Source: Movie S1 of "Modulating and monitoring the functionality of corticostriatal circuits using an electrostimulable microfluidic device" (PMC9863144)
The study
The authors build a microfluidic culture device with holes for stimulating electrodes. Rat cortical and striatal neurons (postnatal day 1-2, Sprague-Dawley) are plated in separate chambers; microchannels from each side lead to a shared central "synapse canal". They test whether the physiology of this corticostriatal circuit can be followed during electrical stimulation.

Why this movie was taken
It is the calcium test with a chemical dye. Live cultures (about 14-21 days in vitro) were loaded with Fluo5F-AM (5 µM), a calcium indicator that brightens when calcium rises and is not restricted to one cell type. The label "Fluo5F-AM_10AP" means a stimulus of 10 action potentials, given at 100 Hz. The bath contained CNQX and AP5, which block glutamate receptors; 30 °C. One panel, epifluorescence, 40x objective, shown in false colour; no colour key is given. The meaning of the dashed lines is not stated; they probably outline the device's channels. Calcium images were acquired at 100 Hz; the movie's playback rate, stimulus time and scale are not given.

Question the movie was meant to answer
Does Fluo5F fluorescence change around the electrical stimulus, and if so where and with what time course?

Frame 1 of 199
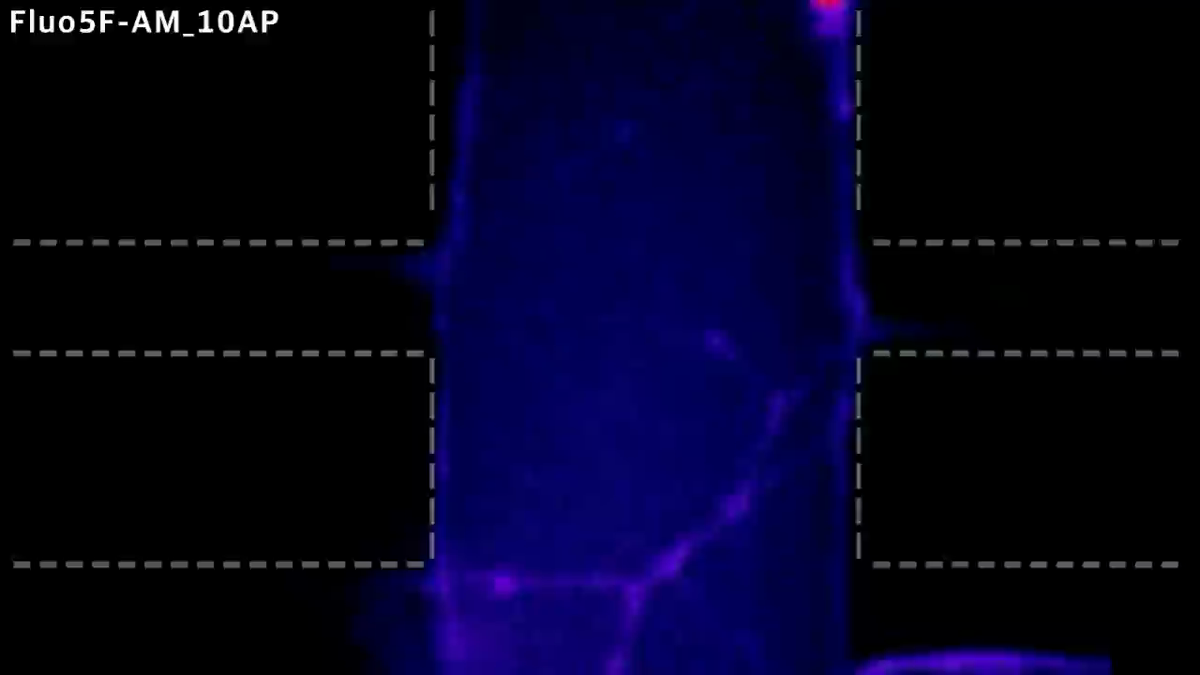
Rat cortical and striatal neurons send neurites through microchannels into a shared central canal, where cortical axons can meet striatal processes and form synapses. Normally, an action potential sweeping along an axon opens voltage-gated calcium channels. Calcium rushes in, most importantly at boutons, where it triggers transmitter release, and is then buffered and pumped out. Ten action potentials at 100 Hz take only about 0.1 s, faster than calcium is usually cleared, so their calcium entry should sum. CNQX and AP5 block ionotropic glutamate receptors, so any response should come mainly from directly excited fibres rather than from glutamatergic relay through the network.

The neurites appear to be at rest: Fluo5F is dim in most of them, as expected for a fairly low-affinity indicator at resting calcium, though one frame cannot establish a baseline. A thin branched neurite crosses the canal, with small swellings that may be boutons, and other processes probably follow the canal walls and enter the channel mouths. A brighter patch against one wall could be a cell body, a neurite bundle or debris holding more dye, so its brightness need not mean higher calcium. Because the dye loads any cell type, these fibres cannot be assigned to cortex or striatum, and some could be glial.

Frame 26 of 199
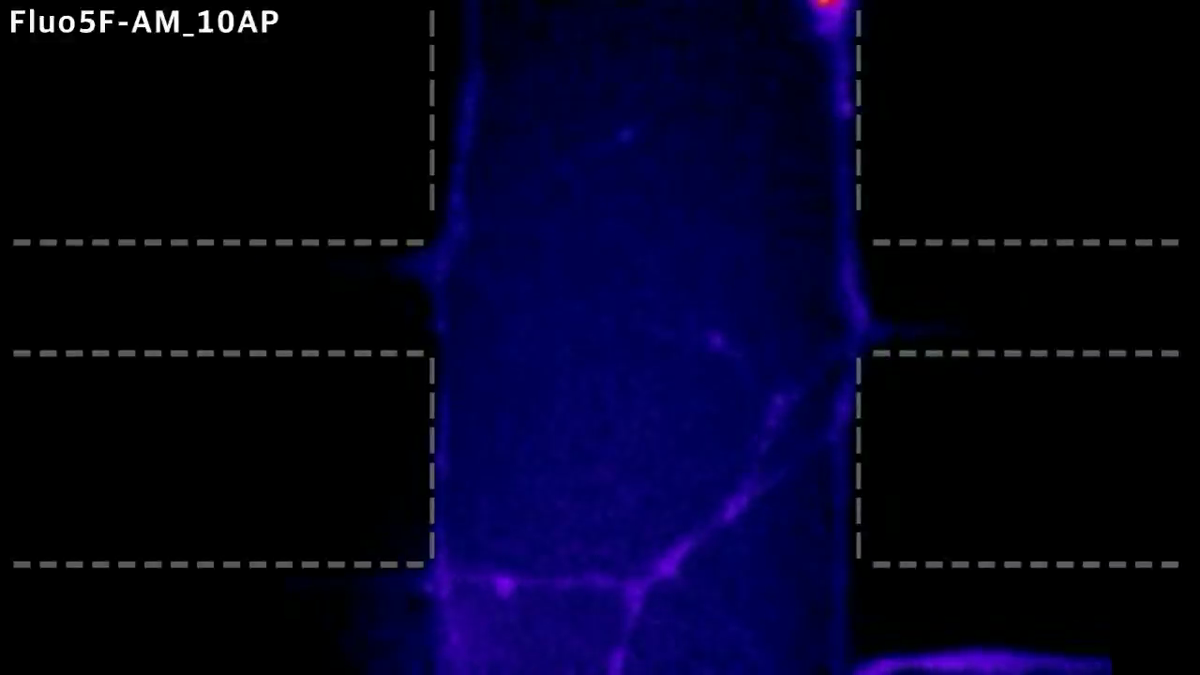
The neurites stay at rest through this interval: neither the branched fibre, its swellings nor the processes along the walls brighten with Fluo5F, and their mean signal holds within about 1%, so no calcium rise large enough for this dye to report is visible. Either the train has not yet been delivered, or these fibres did not respond detectably. A 10-spike burst should raise calcium abruptly in every excited fibre, then let it decay as buffers and pumps clear it, and no such step appears here.

The open canal dims by only about 2%, in one small step near frame 18 when the coarse opening of the video also sharpens, so it shows neither a fall in cell calcium nor clear bleaching. In the sharper picture, a fine process shows more clearly between the diagonal neurite and the channel mouth on the nearby wall. It was already faintly present, so this is not new growth; it suggests that the branched fibre may connect with neurites entering from that channel. This steady state gives a usable resting baseline.

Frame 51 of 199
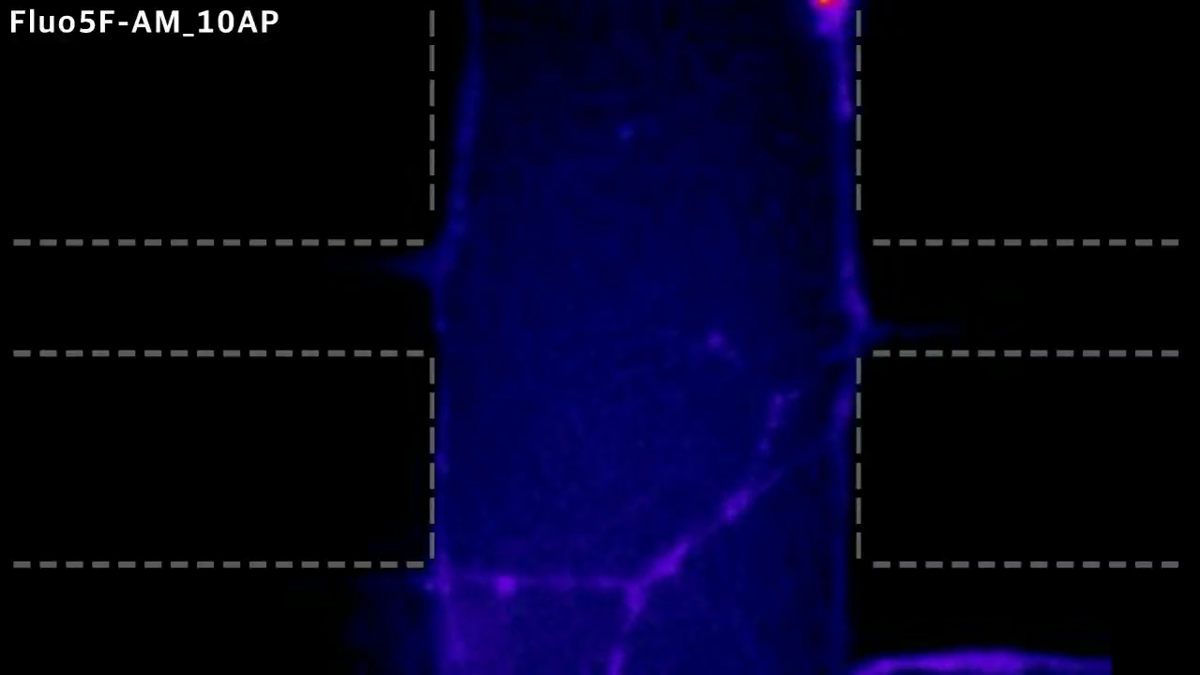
The neurites are still at rest: Fluo5F stays level in the branched fibre, its swellings, the processes along both walls and the open canal, apart from frame-to-frame flicker. No fibre shows the abrupt rise and slower decay expected from a 10-spike train, so the stimulus has probably not yet arrived. Little bleaching can be occurring either, since nothing drifts steadily downward.

No spontaneous calcium transient appears. That fits a network whose glutamatergic drive is blocked by CNQX and AP5, although the stretch may simply be too short to catch one, and single spikes might be too small for this dye to report.

The isolated spots in mid-canal also hold steady, one of them with a faint tail pointing toward the end of the diagonal branch. They could be boutons on an axon too thin or too far out of focus to see, or just dye-loaded debris; a synchronous response to the train would favour boutons.

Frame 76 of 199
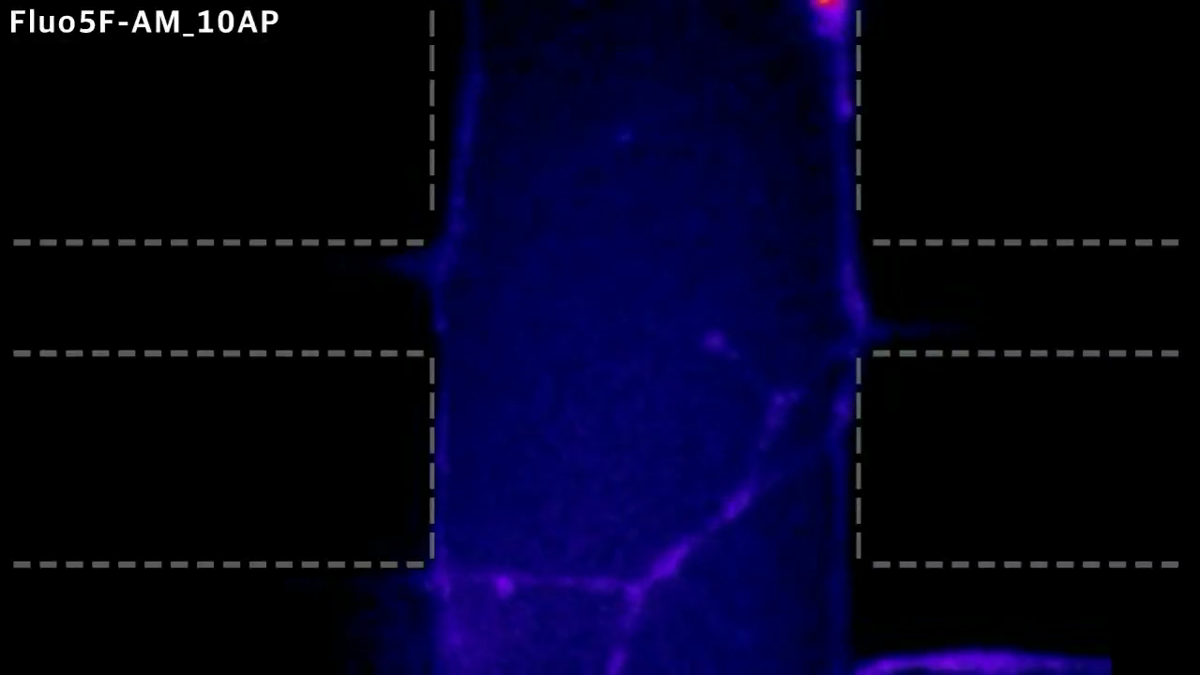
The neurites remain at rest: the branched fibre, its swellings and the processes along both walls keep essentially the same Fluo5F level, with differences no larger than the flicker between neighbouring frames. No fibre shows a calcium rise or a decay, so there is still no sign that the train has been delivered, and the resting baseline simply becomes longer.

The one useful addition is anatomical. The faint tail from the nearer mid-canal spot now and then can be followed almost to the tip of the diagonal branch, as around frame 60 and more faintly here. Because it comes and goes with noise, this is neither growth nor a calcium signal, but it makes free debris less likely. The spot is probably a varicosity on a very thin continuation of that neurite. The more distant spot shows no such link and remains ambiguous.

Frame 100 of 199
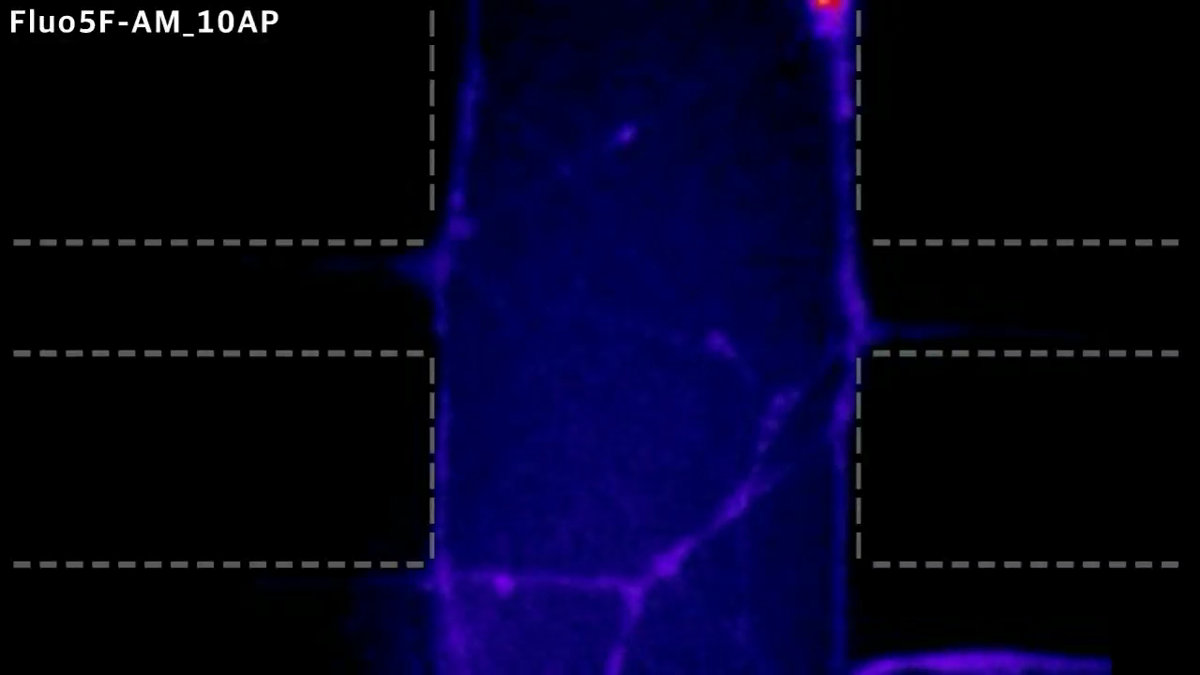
Calcium has just begun to rise in many of the neurites, the first change consistent with the 10-spike train, although the marker that later lights beside the label is still absent. Fluo5F stayed flat until frame 99, then increased together in the far mid-canal spot, swellings on the opposite wall process, the neurite along the other wall, and the fibres in the channel mouths on both sides, which can now be followed further into the channels. Such synchrony across separate fibres fits spikes opening voltage-gated calcium channels. With CNQX and AP5 present, directly excited axons are the likeliest source, rather than glutamatergic relay.

The far spot, ambiguous until now, brightens strongly and a faint trail of dots appears beside it, so it is probably a bouton on a very thin axon rather than debris. Boutons should show large rises because they combine many calcium channels with little volume.

The fork and arms of the branched fibre gain only slightly and its trunk hardly at all. They may be responding a little later, for instance because spikes reach them last, or their rise may still be too small for this dye; one frame cannot show that they are unexcited.

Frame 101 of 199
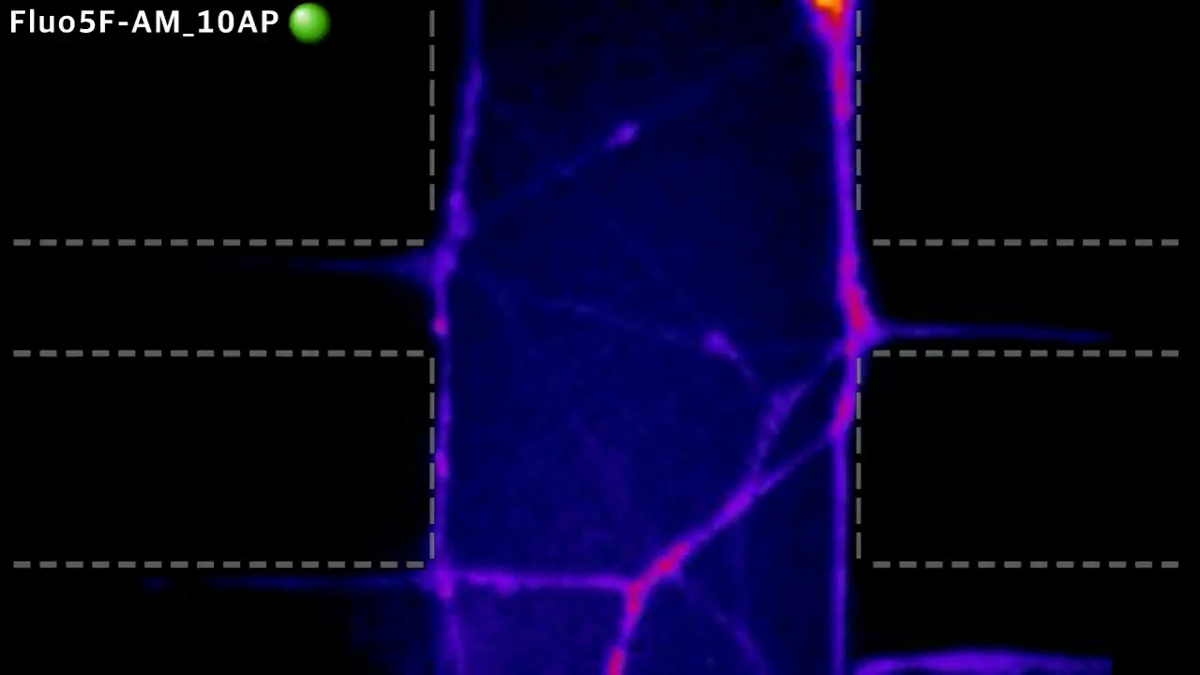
The stimulated axons now load with calcium together: Fluo5F jumps within one frame along both wall bundles, in the fibres inside the channels, and along the trunk and long arms of the branched fibre, which lagged in frame 100. The marker beside the label, probably the stimulus cue, appears in this same frame. In microchannels, cortical axons conduct at about 0.5 m/s [PMC5561146], so spikes cross a field this small within milliseconds and voltage-gated calcium entry should look almost simultaneous. The rise is not a lighting change, because the open canal and the thick process beyond the lower wall barely brighten.

The small rise one frame before the marker was uneven: nearly half of the gain now reached in the far spot, but less than a tenth in the trunk of the branched fibre. Simple mixing of neighbouring frames should not be so uneven. The train may therefore have begun within frame 100 and reached some fibres milliseconds earlier, though video compression could add to the pattern.

Fine fibres also emerge across mid-canal, linking both isolated spots to longer processes, which supports varicosities on thin axons. They were there already; calcium has made them visible. The short beaded branch responds too, more weakly than the arm it joins. The wall bundles' strong signal may simply sum many axons.

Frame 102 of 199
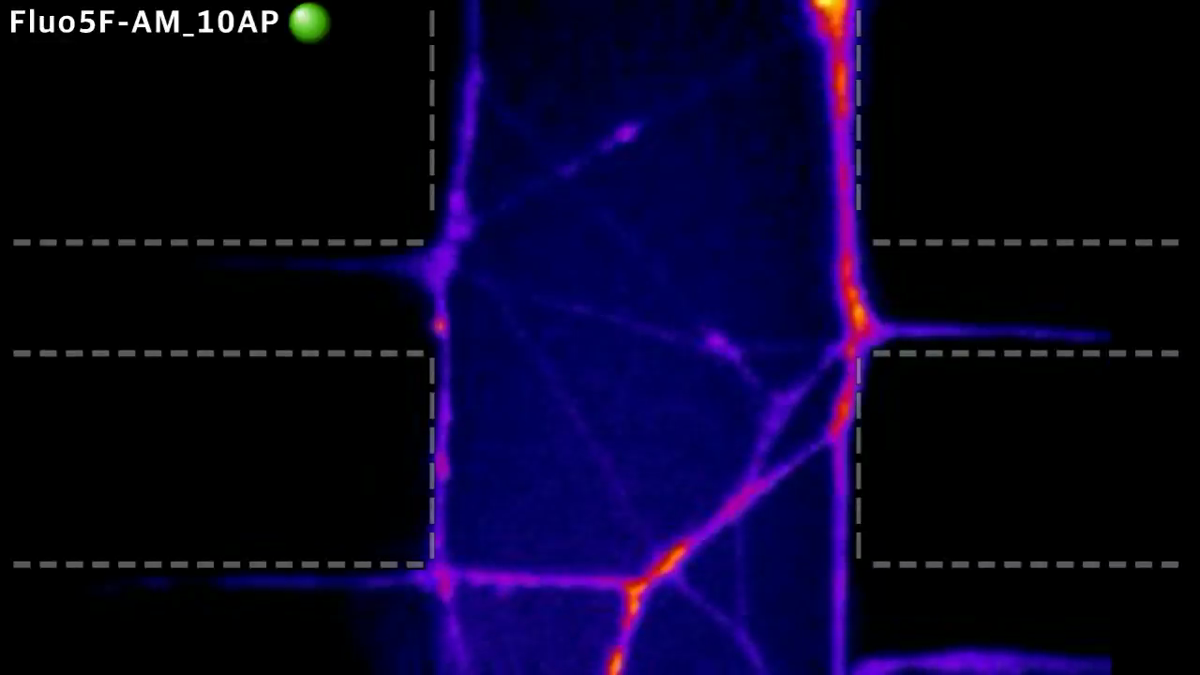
Calcium keeps building up in the excited axons, so entry is still outpacing buffering and extrusion. Fluo5F climbs again most clearly in the brighter wall bundle, at its junction with the channel mouth, and along the trunk and fork of the branched fibre, while the open canal stays dark. If each video frame is one 10 ms image, the train would still be running and each spike would add calcium before the last load is cleared. The playback rate is unknown, though, and slow dye binding could also stretch the rise.

The opposite wall gains less, perhaps because it holds fewer axons or less dye; raw brightness cannot separate these from weaker calcium entry.

Very thin fibres now stand out, including one running obliquely from near the opposite channel mouth to the fork, so excited axons probably cross the canal between the two sides. The short beaded branch keeps brightening as well, in step with its neighbours.

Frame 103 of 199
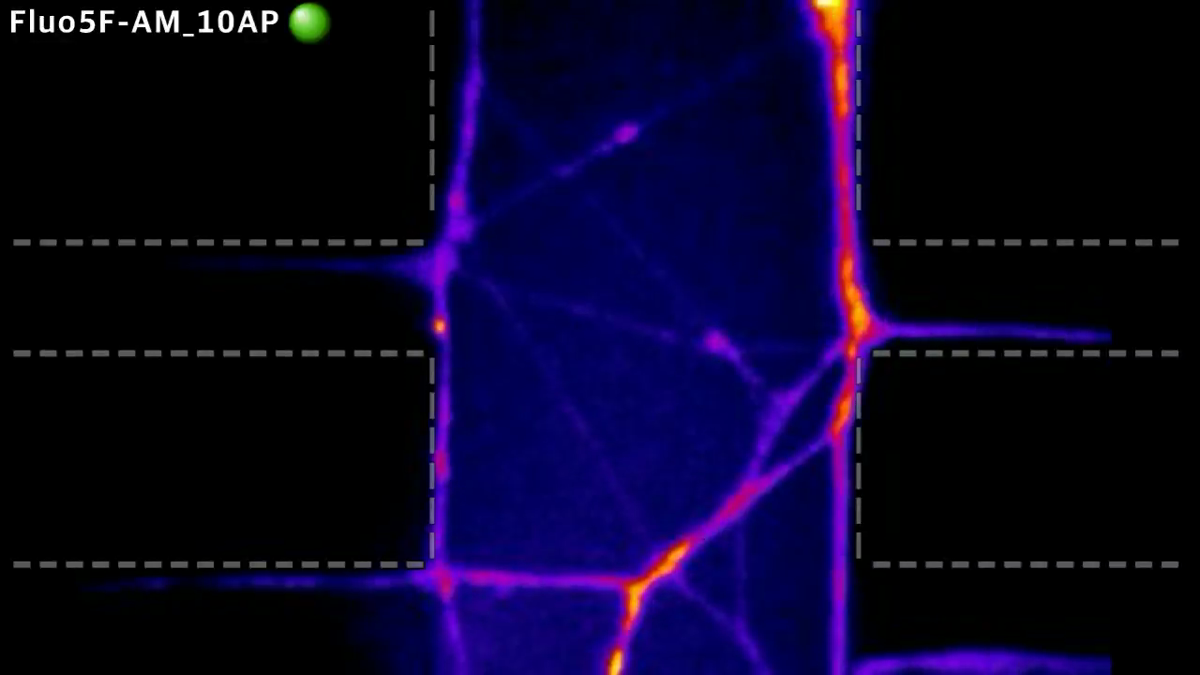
Calcium is still accumulating in the excited axons, with entry continuing to outpace clearance. Fluo5F rises again along the brighter wall bundle, and its high-signal stretches on either side of the channel junction lengthen; the fork and trunk of the branched fibre also gain. The thick process beyond the lower wall hardly changes, so the gain still belongs to particular fibres.

The bundle brightens in place along its length, with no front travelling from one end. That fits spikes repeatedly opening calcium channels all along the axons better than a slow calcium wave spreading from one site.

On the opposite wall, a small swelling just below the channel mouth brightens more than the shaft beside it. It is probably a bouton with dense calcium channels, although a larger dye-filled volume would also exaggerate its signal. The mid-canal varicosities gain fewer units of brightness, but in proportion to the rise each has already made they keep up with the bundle. No fibre has clearly begun to decay, so the peak has not yet been established.

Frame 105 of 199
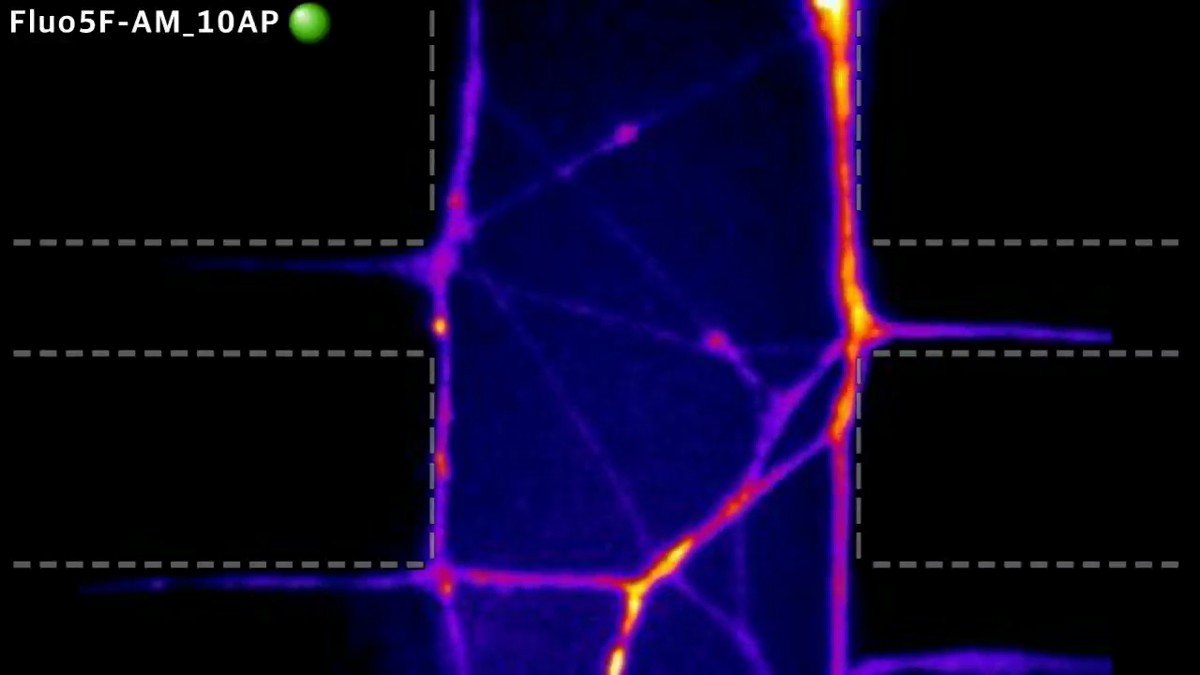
Calcium is still summing in the excited axons, now more gently than in the first jump, as Fluo5F climbs through both frames with no decay yet. The brighter wall bundle gains along almost its whole length, most at its junction with the channel mouth, and the fork and trunk of the branched fibre gain too. Entry therefore still exceeds clearance. The smaller steps could mean that buffering and extrusion are catching up, or that each spike admits less calcium.

Several swellings now stand out from their shafts: two along the opposite wall, the mid-canal varicosity nearer the branched fibre, and a small spot on the axon inside the lower channel on the opposite side. This strengthens the case for boutons, where calcium would drive transmitter release; with CNQX and AP5 present, released glutamate should evoke little postsynaptic response. Dye volume still confounds comparison between swelling and shaft. The canal background stays dark, so the gain remains within the fibres.

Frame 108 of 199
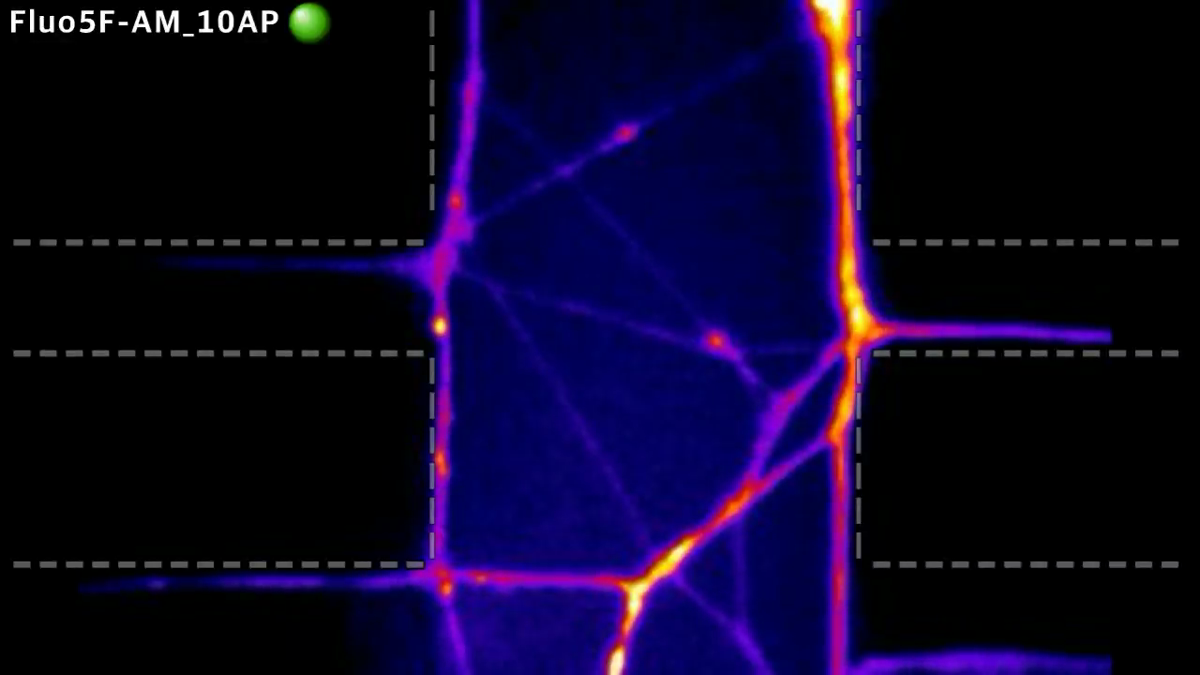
The excited axons are still adding calcium, in small steps and with no decay. Fluo5F rises further along the brighter wall bundle and at its channel junction, and in the fork of the branched fibre. The marker has now stayed on for eight frames. If it marks the train and each frame is 10 ms, about eight of the ten spikes have fired, which would explain the continuing climb; neither timing is confirmed.

The nearer mid-canal varicosity and the swelling below the opposite channel mouth gain more visibly than their thin shafts, as expected if boutons admit more calcium per spike, though larger dye volume remains an alternative. Several fine fibres converge at that varicosity, so overlapping axons may add to its signal. It far outshines each of them, however, so a true swelling is likelier than a simple crossing. The fine axons also become more continuous as their calcium rises, and the short beaded branch has by now more than doubled its resting signal, so it clearly belongs to the responding fibres.

